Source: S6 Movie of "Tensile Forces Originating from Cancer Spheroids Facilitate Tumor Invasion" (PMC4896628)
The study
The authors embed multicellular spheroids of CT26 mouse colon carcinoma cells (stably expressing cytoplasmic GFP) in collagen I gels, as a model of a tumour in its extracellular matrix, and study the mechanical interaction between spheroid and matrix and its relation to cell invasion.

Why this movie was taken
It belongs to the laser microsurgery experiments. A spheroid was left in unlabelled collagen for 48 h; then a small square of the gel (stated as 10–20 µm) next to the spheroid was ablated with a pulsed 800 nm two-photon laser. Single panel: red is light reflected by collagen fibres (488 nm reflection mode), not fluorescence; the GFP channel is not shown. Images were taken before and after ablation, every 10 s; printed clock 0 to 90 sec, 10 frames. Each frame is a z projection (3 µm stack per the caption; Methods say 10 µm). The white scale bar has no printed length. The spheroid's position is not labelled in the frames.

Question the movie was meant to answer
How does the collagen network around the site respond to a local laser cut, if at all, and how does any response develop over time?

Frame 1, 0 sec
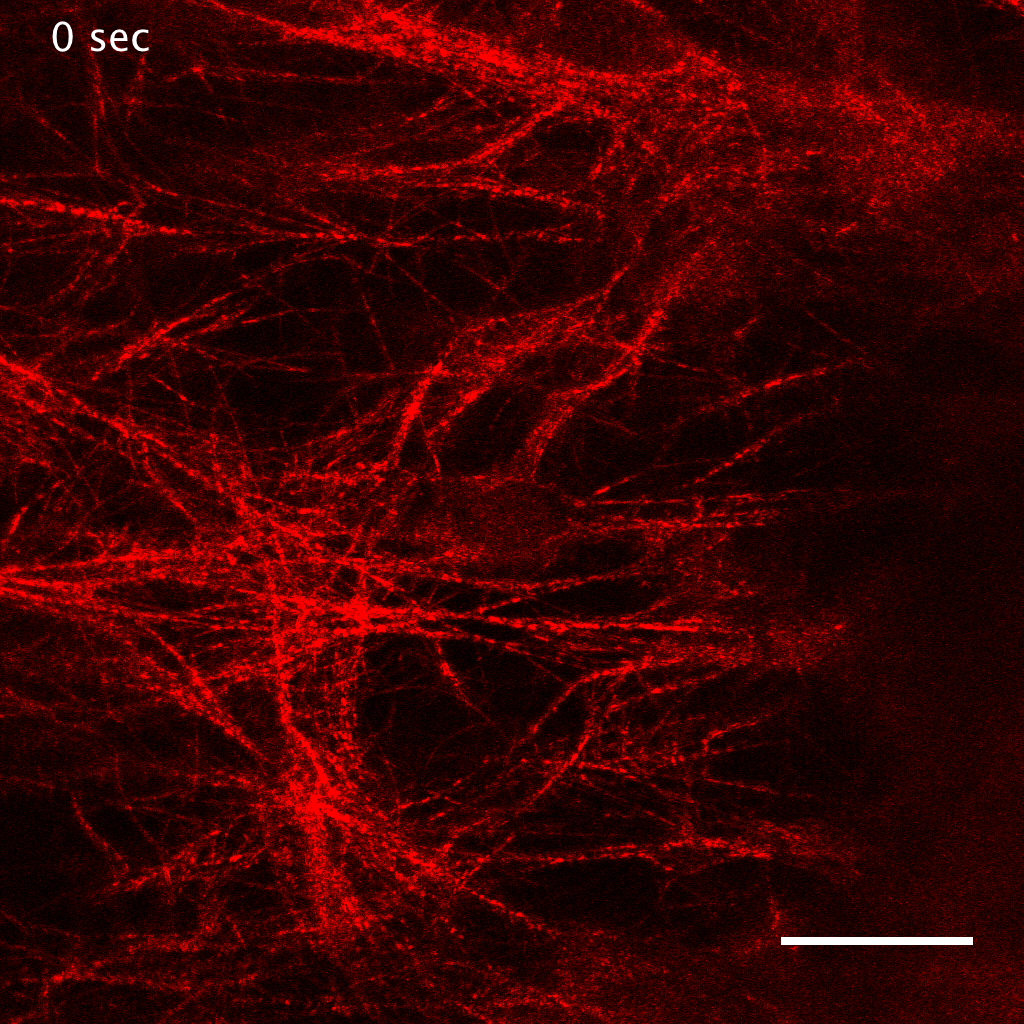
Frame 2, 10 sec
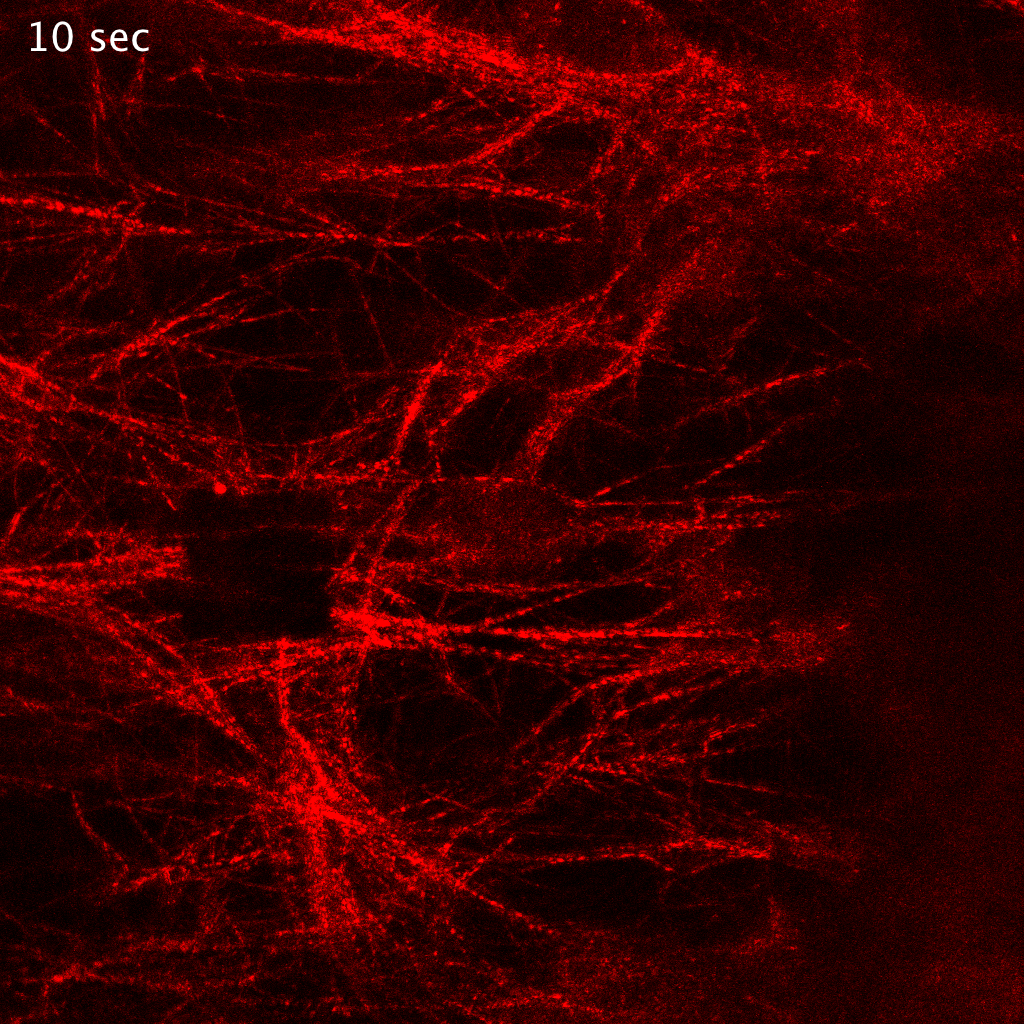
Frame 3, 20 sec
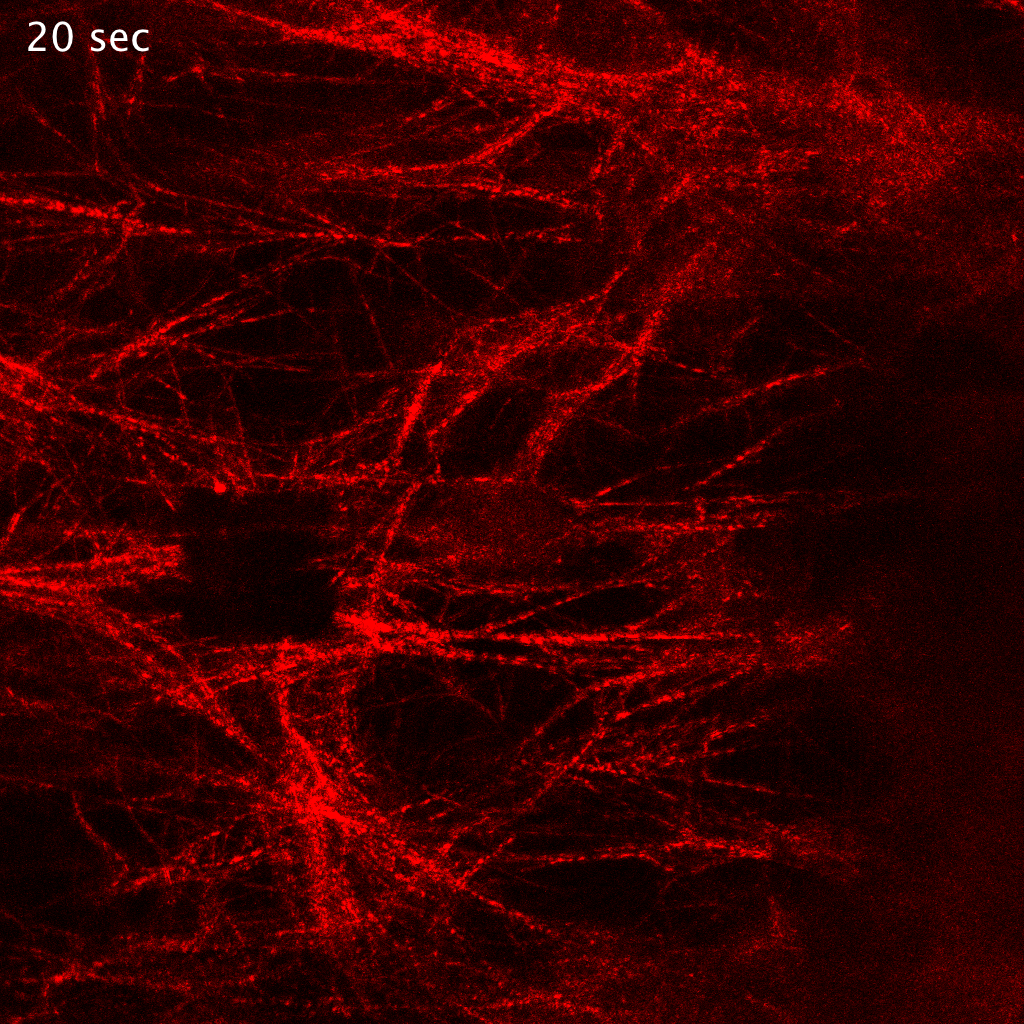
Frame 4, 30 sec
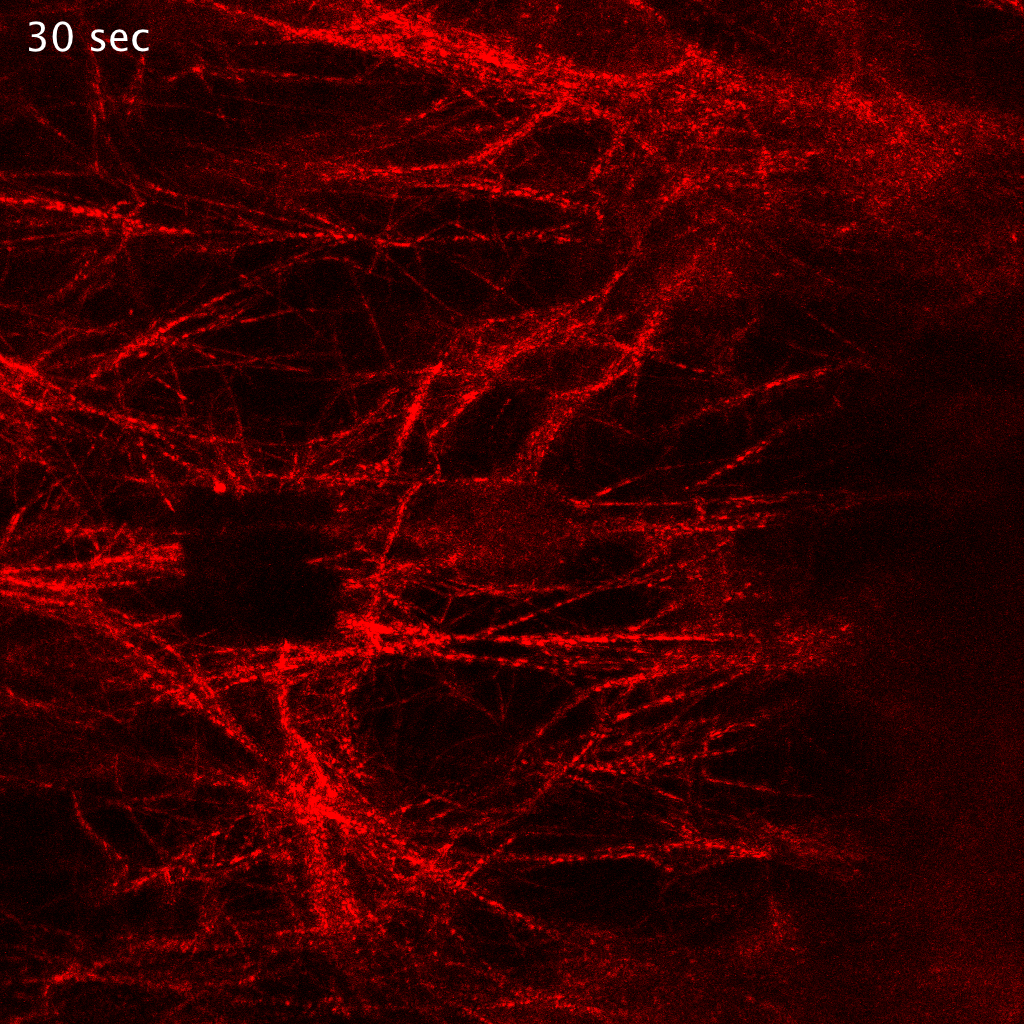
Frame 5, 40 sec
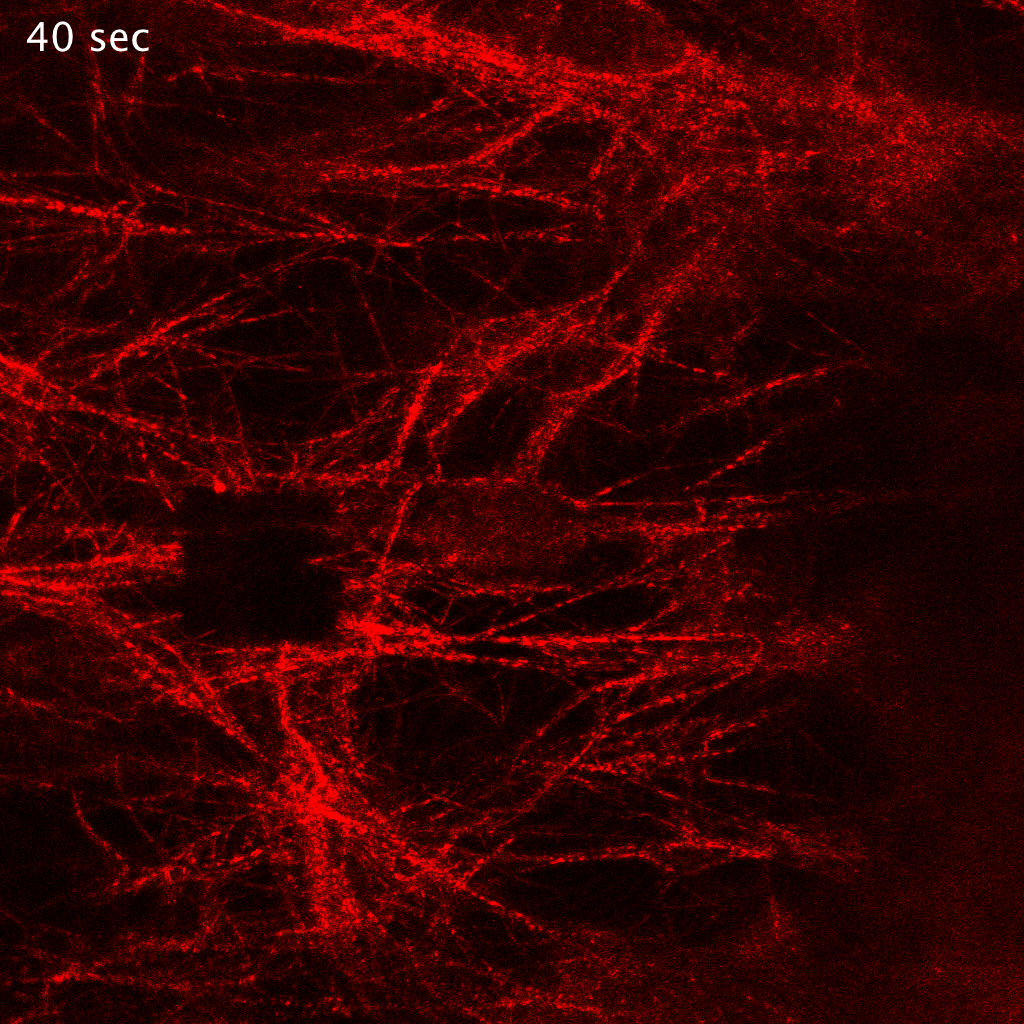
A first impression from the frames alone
Most of the released node motion is across the long radial bundle, not along it. Seen: between 0 and 30 sec the node moves mainly sideways toward the lower node, with a smaller slide along the long bundle. The bundle swings about its spheroid-side end. In the notes, the lengthwise part at 10 sec is only 3-4% of the gap's width out of about 9% in total. Inference: the removed crossing fibres were balancing a pull from transverse fibres that link this node to the lower node, as well as any radial pull from the spheroid. The strongest release near a radial bundle may therefore reflect a node-to-node tension web, perhaps with a circumferential component or cells pulling between tracks. Plain spheroid traction along the fibre would not predict this. The cut's off-centre position next to the node could also produce it.

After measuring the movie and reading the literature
Cut collagen node swings sideways; cause unsettled
In the one laser cut filmed, the fibre junction beside the hole moves more across its main fibre bundle than along it, but that bundle does not point where the paper places the spheroid, so the sideways swing alone does not show a separate sideways tension web.

What cannot be tested comes first: this is one node beside one cut. The spheroid centre is out of frame, and there is no second cut direction, no inhibitor and no 3D tracking. The motion can be measured; its cause cannot be proved.

The first reader saw the node beside the hole move more across its long bundle than along it, and inferred a sideways tension web that plain spheroid traction would not predict.

The motion is real. The node moves (6.8, 11.2) px at 10 s, (10.9, 18.4) at 30 s and (14, 20.5) at 90 s; far-field scatter is about 0.6 px and sham patches stay still (24 of 24). Along the bundle that is 11.8 px, across it 17.8, at 30 s. The sideways part fades from 22 px to about 1 px at the bundle's right end, which itself slides 6-9 px.

The weak step is treating the bundle as the spheroid radius. Fig 4A shows the GFP that the movie omits, with an arrow about 40° below horizontal; the bundle lies at 3°. Against the arrow the motion is 20 px radial and 7 px sideways. If instead the spheroid lies along the bundle's nearest green edge, at 5.5°, the motion is mostly sideways. The changeover is about 14°.

The field looks like the release of an oblique tension. Upper-left material recoils antiparallel to the node (-121° against 59°; 41 patches). A lost force at 26-40° would give the node's direction if it were two to four times stiffer along the bundle than across. That ratio was calculated to fit, not measured.

Several measurements favour the first reader. The upper-left recoil is 25° steeper than its own fibres, and the hole opens 6 px vertically against 13 px horizontally. A severed vertical strand drops 4-7 px toward a lower node that hardly moves. So some tension across the bundle direction was probably released. That strands to the lower node drove the motion is not shown: the strand below the node becomes more bowed from frame 3, as if pushed, though frame 2 goes the other way and the outline is fuzzy.

The paper reports recoil toward the spheroid and plots one line; its merged image shows the swing unremarked. The node moves as far off that line as along it. Figs 2 and 5 contain no laser cut. Related ablation papers report tension or its consequences, not this split, in the passages read. What remains is a correct observation of one event, with ordinary fibre mechanics as the likelier cause.

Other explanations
1. Transverse tension linking node and lower node as a real contributor (the first reader's), about 30%.
For: vertical hole opening of 6 px; both sides recoil near 60°; one vertical strand severed by the cut drops 4-7 px while the lower node moves 1-2 px; node-lower node distance shortens 6.5% (10-12% near the node).
Against: shortening is also what a pushed strand does. The right strand's outline becomes more bowed from frame 3 on (about -7 to -14 px in frame 1, about -15 to -20 px later) and looks kinked. Against that reading: in frame 2 it was slightly less bowed, and the outline depends on threshold. Nothing shows that this tension is circumferential or made by cells between tracks.

2. Off-centre cut geometry alone, about 10%. Direction from hole centre to node is 26°, motion about 58°; it must be combined with softer sideways compliance, and is then part of the best explanation.

3. Projection, focus or drift artefact, about 5%. Far-field motion under 1 px; sham patches 0; node NCC 0.82-0.92; smooth decay along the bundle. A z component cannot be seen in a projection.

4. Local pulling by invaded cells: GFP cell right of the hole, thin process near the lower node. The cell beside the hole and the lower node each move only 1-2 px. Not excluded; overlaps with 1.

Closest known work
Nearest: PMC4896628 (opened; source), same cut, recoil reported toward the spheroid and plotted along one line. Left as new: only the along/across split and full displacement field of this one cut, and the caution that a one-line kymograph misses half of this node's motion.

PMC8115695 (opened at the ablation passages): UV cuts of collagen ahead of mammary organoid branches; branch and matrix relax in opposite directions. Same logic; cut at a branch tip, no transverse component in the passages read.

PMC4773852 (opened at the laser passages): severing collagen near a tumour spheroid keeps fibre orientation but abolishes endothelial guidance; no recoil in the passages read.

PMC4348423 (opened at passages): sheared collagen carries very uneven stress; cites non-affine and floppy-mode responses. General background; no ablation.

PMC11244807, PMC10131159 (not opened; search openings only): fibre buckling and densification models.

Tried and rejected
- Drift, repeated frames and focus jump: not sufficient.
- My earlier view that almost nothing opens above or below the hole: withdrawn. Sector medians diluted it; patches hugging the edges show -2 and +4 px.
- Upper thin fibres (440,580; 520,575) tracked inconsistently and were dropped, as was one left-edge outlier.
- First structure-tensor angles disagreed with visible fibres; redone.
- Band-edge bow in a check was distorted by rows touching the node; repeated on clean rows, where frame 2 still goes the other way.
- Length changes cannot tell a pulling strand from a pushed one.
- The paper's kymograph was reproduced only qualitatively; strain 0.23 was not re-derived.

